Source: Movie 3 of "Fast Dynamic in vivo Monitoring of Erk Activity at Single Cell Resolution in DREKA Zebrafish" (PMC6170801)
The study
The authors made a transgenic zebrafish line, DREKA, that expresses a kinase translocation reporter for Erk (ERK-KTR-Clover) under the ubiquitin promoter, and test it in living embryos. By design, the green reporter sits mainly in the nucleus when Erk is inactive and moves to the cytoplasm, sparing the nucleus, when Erk is active. The readout is where the green signal lies within each cell.

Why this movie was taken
It is part of a laser-wounding assay in muscle. A 54 hpf DREKA embryo, anaesthetised and embedded in agarose, was illuminated with high laser power in a chosen region for 80-90 s. Single panel, green mClover only, no separate nuclear marker. Single confocal plane, 40x objective, one image every 2.58 s. Recording starts about 65 s after the wound appeared, so there is no pre-wound frame; the printed clock runs from 0 to about 17 min. The circle marks the wound; white arrows mark muscle cells and a yellow arrow, described in the caption, marks a skin epithelial cell. Scale bar 25 µm.

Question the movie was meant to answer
Does the reporter's localisation change in cells around a laser wound, and if so when and in which cells?

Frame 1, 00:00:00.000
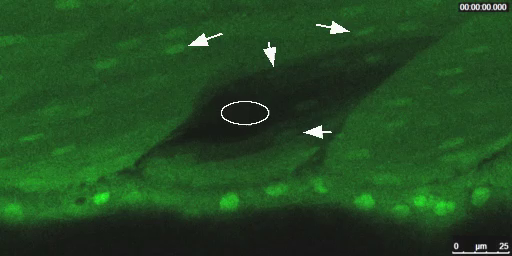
The wound sits in trunk muscle of a two-day-old zebrafish, where long, multinucleate fibres run between the myosepta that divide one muscle segment from the next. A layer with rounder, brighter nuclei, probably mostly skin epithelium, borders the muscle. All these cells carry ERK-KTR-Clover: active Erk phosphorylates the reporter, weakening its nuclear import and favouring export, so each nucleus reports its own Erk activity. The experiment asks whether injury switches Erk on, how fast, and how far from the damage.

About 65 s after wounding, Erk appears low in most readable cells: spindle-shaped muscle nuclei, including those at the two arrows farther from the wound, stand out modestly above their cytoplasm, and the skin nuclei more strongly. Without a pre-wound frame, I cannot tell whether this is the resting state or a response not yet begun.

The injured fibres have lost most of their signal in a wedge that follows the fibre direction and ends sharply at oblique borders, probably myosepta. Soluble reporter could have leaked through torn membranes or been bleached throughout the continuous cytoplasm; this darkness is not an Erk readout. Faint nuclei persist there, but at the two arrows nearest the wound localisation is hard to judge.

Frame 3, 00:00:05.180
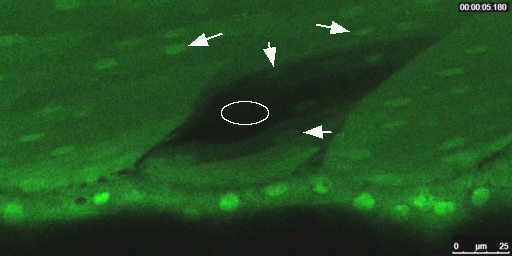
Erk activity shows no detectable change in any readable cell over these five seconds. The muscle nuclei at the two arrows farther from the wound, those across the neighbouring myoseptum, and the rounder skin nuclei all keep the reporter slightly or clearly above their cytoplasm, with differences no larger than frame-to-frame noise. This is expected: even if Erk were already being activated, the reporter must be phosphorylated and then carried out through the nuclear pores, and in other cells KTRs typically take minutes to redistribute. So the stillness does not rule out signalling that has already begun upstream.

The injured fibres also stay dark, with the same sharp edge against their neighbours. Reporter is not visibly flowing in from intact fibres, which fits each fibre being a separate membrane-bound compartment, but this does not distinguish leakage from bleaching. These frames therefore serve as an early post-wound reference for later shifts.

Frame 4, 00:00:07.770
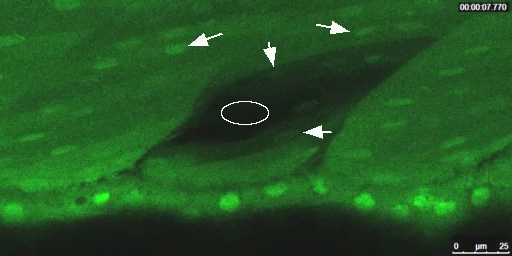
Erk signalling still shows no visible output about 73 s after the wound appeared. In the muscle segment next to the injured one, the same spindle-shaped nuclei keep the reporter slightly above the surrounding cytoplasm, and the rounder, probably skin, nuclei remain strongly loaded. Small differences in how crisp single nuclei look are within noise for one thin confocal plane. A 2.6 s step is short compared with the minutes KTRs usually need to shift, so this neither supports nor excludes Erk activation already under way.

The injured fibres are mechanically stable over this step too: their dark territory keeps its outline, and neighbouring nuclei hold their positions, so I see no contraction or retraction. The faint nuclei inside it persist without obvious refilling of the cytoplasm around them, which still fits either leakage or bleaching.

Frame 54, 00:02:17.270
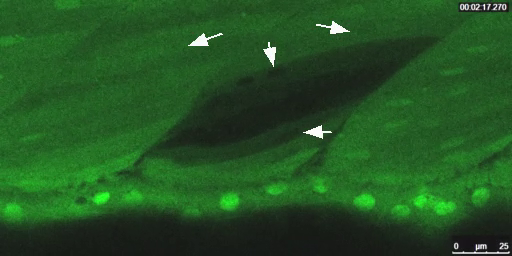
Muscle cells around the wound have begun moving ERK-KTR out of their nuclei, the expected output of Erk activation. The dimmed fibres lead: two nuclei at the upper near arrow are darker than their cytoplasm by about two minutes, roughly three minutes after wounding, and the nucleus at the lower near arrow has lost its excess. The two outer nuclei still hold most of theirs at 1:00, then empty. The one in the injured segment reaches half of its eventual shift at about 2:00, the one across the myoseptum nearer the laser spot at about 2:20, so both are now blended. Nuclei across the opposite myoseptum fade only slightly and skin nuclei stay loaded, which argues against general bleaching or defocus. The cue is probably calcium, ATP or released growth factors, none measured here.

The dimmed fibres behave in two ways. In the upper one, signal falls at one end and rises at the other while its total holds, so reporter is probably diffusing within a sealed, bleached fibre. The darkest core instead loses about a quarter of its remaining signal along its length, and its faint nuclei empty, which favours leakage. Because the core nuclei lie in a leaking fibre, their loss is not evidence of Erk.

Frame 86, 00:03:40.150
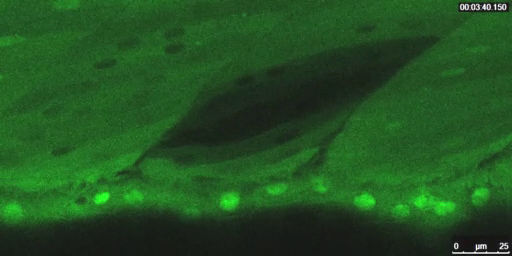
Erk activation is now spreading outward through the muscle, with its output generally appearing later farther from the injured fibres. The nucleus at the lower near arrow is clearly dark by about 2:35, and those at the two outer arrows go from blended to darker than their cytoplasm over the next half minute. Nuclei 30-55 µm from the injured fibres, across the myoseptum nearer the laser spot, reach half of their shift between about 2:35 and 3:00, so that boundary does not stop the signal. Across the opposite myoseptum the nearest nuclei, only 10-25 µm from the injured fibres, lag: several are just fading and a few remain loaded. Two muscle nuclei beyond the next boundary on the spot side also stay loaded.

This fits a cue diffusing or being relayed between cells, but the two sides differ too much for distance alone; fibre state or export rate could contribute. Nearby nuclei clearing together may share active Erk within one multinucleate fibre.

The bright skin nuclei remain loaded, but the response may not be confined to muscle. Small nuclei in the border tissue between the injured fibres and those skin nuclei turn dark from about 2:45; their cell type is uncertain. The injured core stays dark.

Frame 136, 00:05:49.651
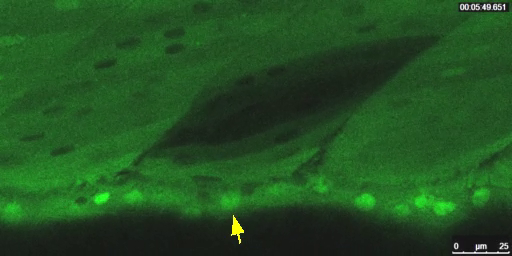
Erk activation now appears to have reached the skin, so the response extends beyond muscle. The epithelial nucleus at the yellow arrow, directly beneath the injured fibres, stays loaded until roughly 4:45. It then loses ERK-KTR gradually and has given up about half of its excess almost seven minutes after wounding, still clearly above its cytoplasm. Its neighbour about 20 µm toward the adjacent myoseptum fades over the same period. Most skin nuclei farther along stay bright in the same plane, which argues against general bleaching or focus drift and suggests a local cue. The delay relative to nearby muscle could reflect later arrival of that cue, a higher activation threshold, or a larger nuclear pool of reporter to export.

Muscle keeps recruiting too: in the segment nearer the laser spot, more distant nuclei become darker than their cytoplasm while earlier responders stay cleared, so Erk activity is probably sustained there. Across the opposite myoseptum, several nuclei are now faintly darker than their cytoplasm, but others still hold reporter and one has not shifted at all, so that segment lags and responds unevenly.

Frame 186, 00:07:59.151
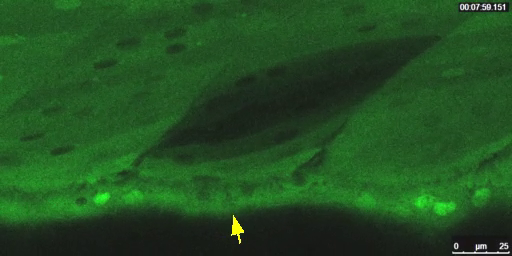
Erk activation is now spreading along the skin, but cell by cell rather than as a smooth front. The epithelial nucleus at the yellow arrow finishes blending into its cytoplasm by about 7:00, roughly two minutes after it began losing ERK-KTR, and is slightly darker than it by 8:00. The nucleus beside the adjacent myoseptum, about 40 µm away, empties between roughly 6:00 and 8:00. Those about 60 and 75 µm away on that side begin at about 6:00-6:20 and have lost about half of their excess by 8:00. So has one nearly 100 µm away on the opposite side, slightly sooner.

Two nuclei only about 40-60 µm from the arrowed cell stay bright, as does a cluster farther along. General bleaching would not spare them, and distance alone does not explain who responds; they may belong to another skin layer or cell type, or have a higher activation threshold.

Muscle nuclei that cleared earlier remain dark nine minutes after wounding, so export still outweighs import there. Across the adjacent myoseptum, at least one nucleus remains slightly loaded.

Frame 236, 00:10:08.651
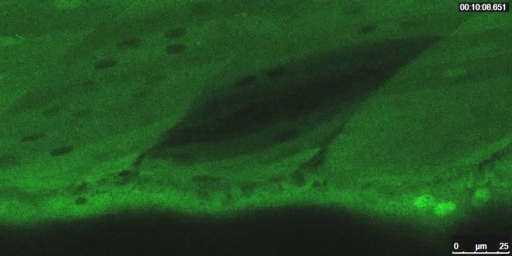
Erk activation has now probably reached the two late skin cells on the side nearer the laser spot, about 45-60 µm from the cell that carried the yellow arrow. The brighter one starts losing ERK-KTR shortly after 8:00, falls to about half of its excess by 9:40, and is still slightly loaded at 10:08. The nearer, fainter one drops mainly after about 9:00 and is not quite blended either. A small dark structure beside the brighter nucleus keeps its contrast, which argues against focus drift. These cells were therefore late rather than unresponsive, which weakens my earlier suggestion of a different cell type or layer and leaves a higher threshold or later cue arrival. The half-emptied nuclei on the opposite side have finished blending.

The bright cluster about 85-115 µm away still retains reporter, so the skin response remains spatially limited eleven minutes after wounding.

Muscle nuclei that responded earlier stay dark, consistent with sustained Erk activity, while one across the adjacent myoseptum remains loaded.

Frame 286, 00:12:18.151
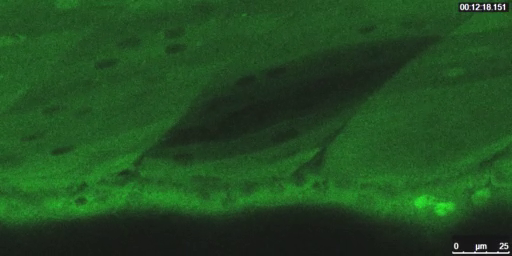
The skin response is still completing while the muscle response has passed its peak. The two late epithelial nuclei on the spot side keep losing ERK-KTR, cross their cytoplasm between about 10:30 and 11:00, and by 12:18 show as discs darker than it. Erk activation there has therefore gone beyond simple blending. No new nuclei join, and the distant bright cluster still retains most of its reporter.

Most responding muscle nuclei remain darker than their cytoplasm. The reporter exchanges continuously between the two compartments, so holding it out this long implies that Erk activity persists in these fibres rather than ending as a brief pulse.

A small, shared return is beginning away from the wound: most nuclei in the spot-side segment, and the responders across the opposite myoseptum, regain a little contrast-matching reporter. Nuclei in the dimmed fibres do not. Focus drift is unlikely to produce this split, since fixed structures and still-loaded nuclei keep their contrast. Erk output is probably starting to weaken farther from the damage, where the cue may be fading or phosphatases gaining.

Beyond the two late skin cells, one patch that began slightly darker than its surroundings is now brighter. It may be a skin nucleus in which Erk is falling, but a cell moving into the plane is possible.

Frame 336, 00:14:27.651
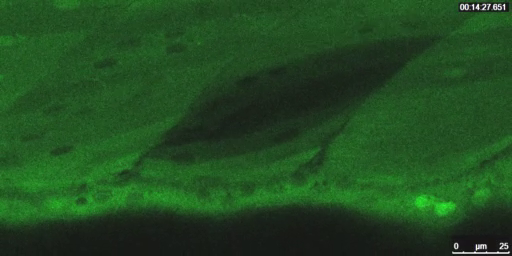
Erk output is weakening in muscle away from the wound, although it stays above its starting level more than fifteen minutes after wounding. In the segment nearer the laser spot, nearly all responding nuclei lose some of their darkness together, including both of a close pair and those in the lower part of the segment. Responders across the opposite myoseptum return to about the level of their cytoplasm. In contrast, nuclei in the dimmed fibres stay dark with almost no change. If Erk or its upstream cue is declining, phosphatases let import bring ERK-KTR back, and the cells closest to the damage would plausibly be the last to lose the cue.

I would call this an early, partial return: nuclei in the spot-side segment remain darker than their cytoplasm. Focus drift is an unlikely cause, because the still-loaded nuclei in the same plane and the dark structure in the skin keep their contrast.

The response has not visibly expanded. The skin nuclei that emptied late stay darker than their cytoplasm, the distant bright pair stays loaded, and so does one muscle nucleus across the opposite myoseptum. The injured core remains dark.

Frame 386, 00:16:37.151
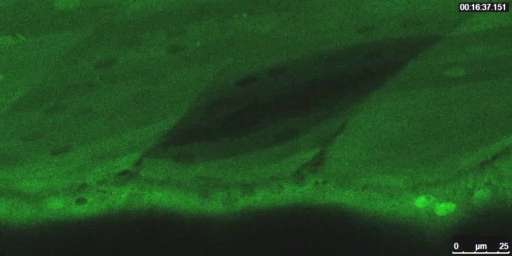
The partial return of ERK-KTR continues in muscle away from the wound, so Erk output there is probably declining almost 18 minutes after wounding. Nuclei in the segment nearer the laser spot stay darker than their cytoplasm but have regained roughly a fifth to a third of the reporter excess they lost. In the dimmed fibres the nuclei remain nearly as dark as at their peak response, so activity appears to last longest next to the damage. An elongated nucleus at the border between muscle and skin, beneath the injured fibres, has also regained reporter. This spatial pattern is hard to explain by focus, because still-loaded nuclei and fixed dark structures keep their contrast.

Across the opposite myoseptum, one muscle nucleus stays loaded, as it has from the start. The distant bright skin pair also persists, but its lobed, mottled form makes me less sure these are ordinary loaded nuclei; autofluorescent or unusually reporter-rich cells are possible, so they weakly define the response's limit.

The skin nuclei that responded late stay emptied, even though a patch on the far side of the small dark structure keeps brightening. That patch is a different cell. The injured core stays dark, with at most slight refilling.

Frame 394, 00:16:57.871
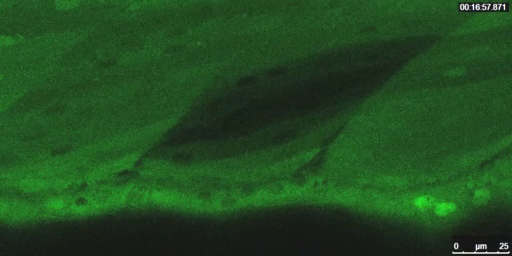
Erk signalling shows no resolvable further change over these last 20 seconds, which end about 18 minutes after wounding. Muscle nuclei in the segment nearer the laser spot keep the reduced darkness they reached over the preceding minutes, with differences inside frame-to-frame noise. They remain darker than their cytoplasm, so Erk output there is partly lowered rather than back at its starting level. Nuclei in the dimmed fibres are still clearly dark. The small dark structure and the bright distant pair in the skin look as sharp as before, so a late loss of focus does not account for the difference between these regions.

The late-responding skin nuclei remain emptied. The patch across the small dark structure from them stays brighter than its surroundings, and its gain over the recording would fit falling Erk in one skin cell, though its identity is uncertain. Across the opposite myoseptum, one muscle nucleus still holds more reporter than its cytoplasm, and the injured core has not refilled appreciably. The recording therefore ends with the decline of signalling under way but incomplete, and before visible repair.

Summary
Erk phosphorylation drives ERK-KTR out of nuclei, so each nucleus reports local Erk activity. About 65 s after wounding (clock 0:00), most readable muscle and skin nuclei were loaded, and some injured fibres had lost most of their signal. Muscle responded first: nuclei in the dimmed fibres were darker than their cytoplasm by about 2:00-2:30. Export then spread outward, crossing the myoseptum nearer the laser spot, where nuclei 25-55 µm from the injured fibres half-shifted between about 2:20 and 3:00. The segment across the opposite myoseptum lagged by up to two minutes. Skin followed: the yellow-arrow cell lost nuclear reporter from about 4:45 and blended by about 7:00, with others following until about 11:00. From about 11:00, muscle nuclei away from the wound regained reporter, about a fifth to a third of what they had lost by 16:58, while those in the dimmed fibres stayed dark. Fixed structures and still-loaded nuclei kept their contrast, so this is probably declining Erk output rather than focus drift. In other zebrafish wounds, muscle and skin Erk activation is also transient (PMC8175085). The cue, probably released or relayed from damaged cells, was not measured.

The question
Yes: localisation changes in muscle around the wound within about 1.5-3 min on the clock (2.5-4 min after wounding), then in skin from about 5 min. Frames 0:00, 2:17 and 7:59 show muscle nuclei going from loaded, to blended or dark, to clearly dark; 7:59 also shows the emptied yellow-arrow skin cell while other skin nuclei remain loaded. This movie alone only partly shows that wounding activates Erk, since it has no pre-wound frame, unwounded control or nuclear marker. Companion movies of younger embryos help: with the MEK inhibitor trametinib, intact nuclei around the wound stay loaded for 14 min, whereas with DMSO they darken. The resting state, any effect of imaging light and the full recovery remain uncertain.

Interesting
1. The segments on either side responded unequally: spot-side nuclei became clearly dark, whereas those across the opposite myoseptum responded later, mostly blended or went faintly dark, and one never shifted, although some lay nearer the injured fibres. Wound position, cue transport or fibre type could explain this. The difference is fairly certain, its cause is not. Wounding at different positions within a segment, with calcium imaging, would test it.

2. Skin nuclei emptied in an order that did not follow distance: one nearly 100 µm from the yellow-arrow cell was half emptied by about 7:30, while two only 45-60 µm away reached that point at about 9:40-10:20. Thresholds, cell type or reporter level may differ. I am moderately sure; single-plane imaging limits identity. Layer-specific nuclear markers, three-dimensional imaging, and ATP-receptor or EGFR inhibitors would help.

3. The dimmed fibres were of two kinds. In the upper one, reporter evened out with no net loss and nuclei went darker than their cytoplasm, as in a bleached but sealed fibre that can still signal. The core lost about a quarter more signal in the first two minutes and its nuclei emptied, which favours leakage. Nuclei in a wounded fibre also faded under MEK inhibition, so that loss does not report Erk. I have moderate confidence. A membrane-impermeant dye and a second, unbleached cytoplasmic protein would distinguish these.

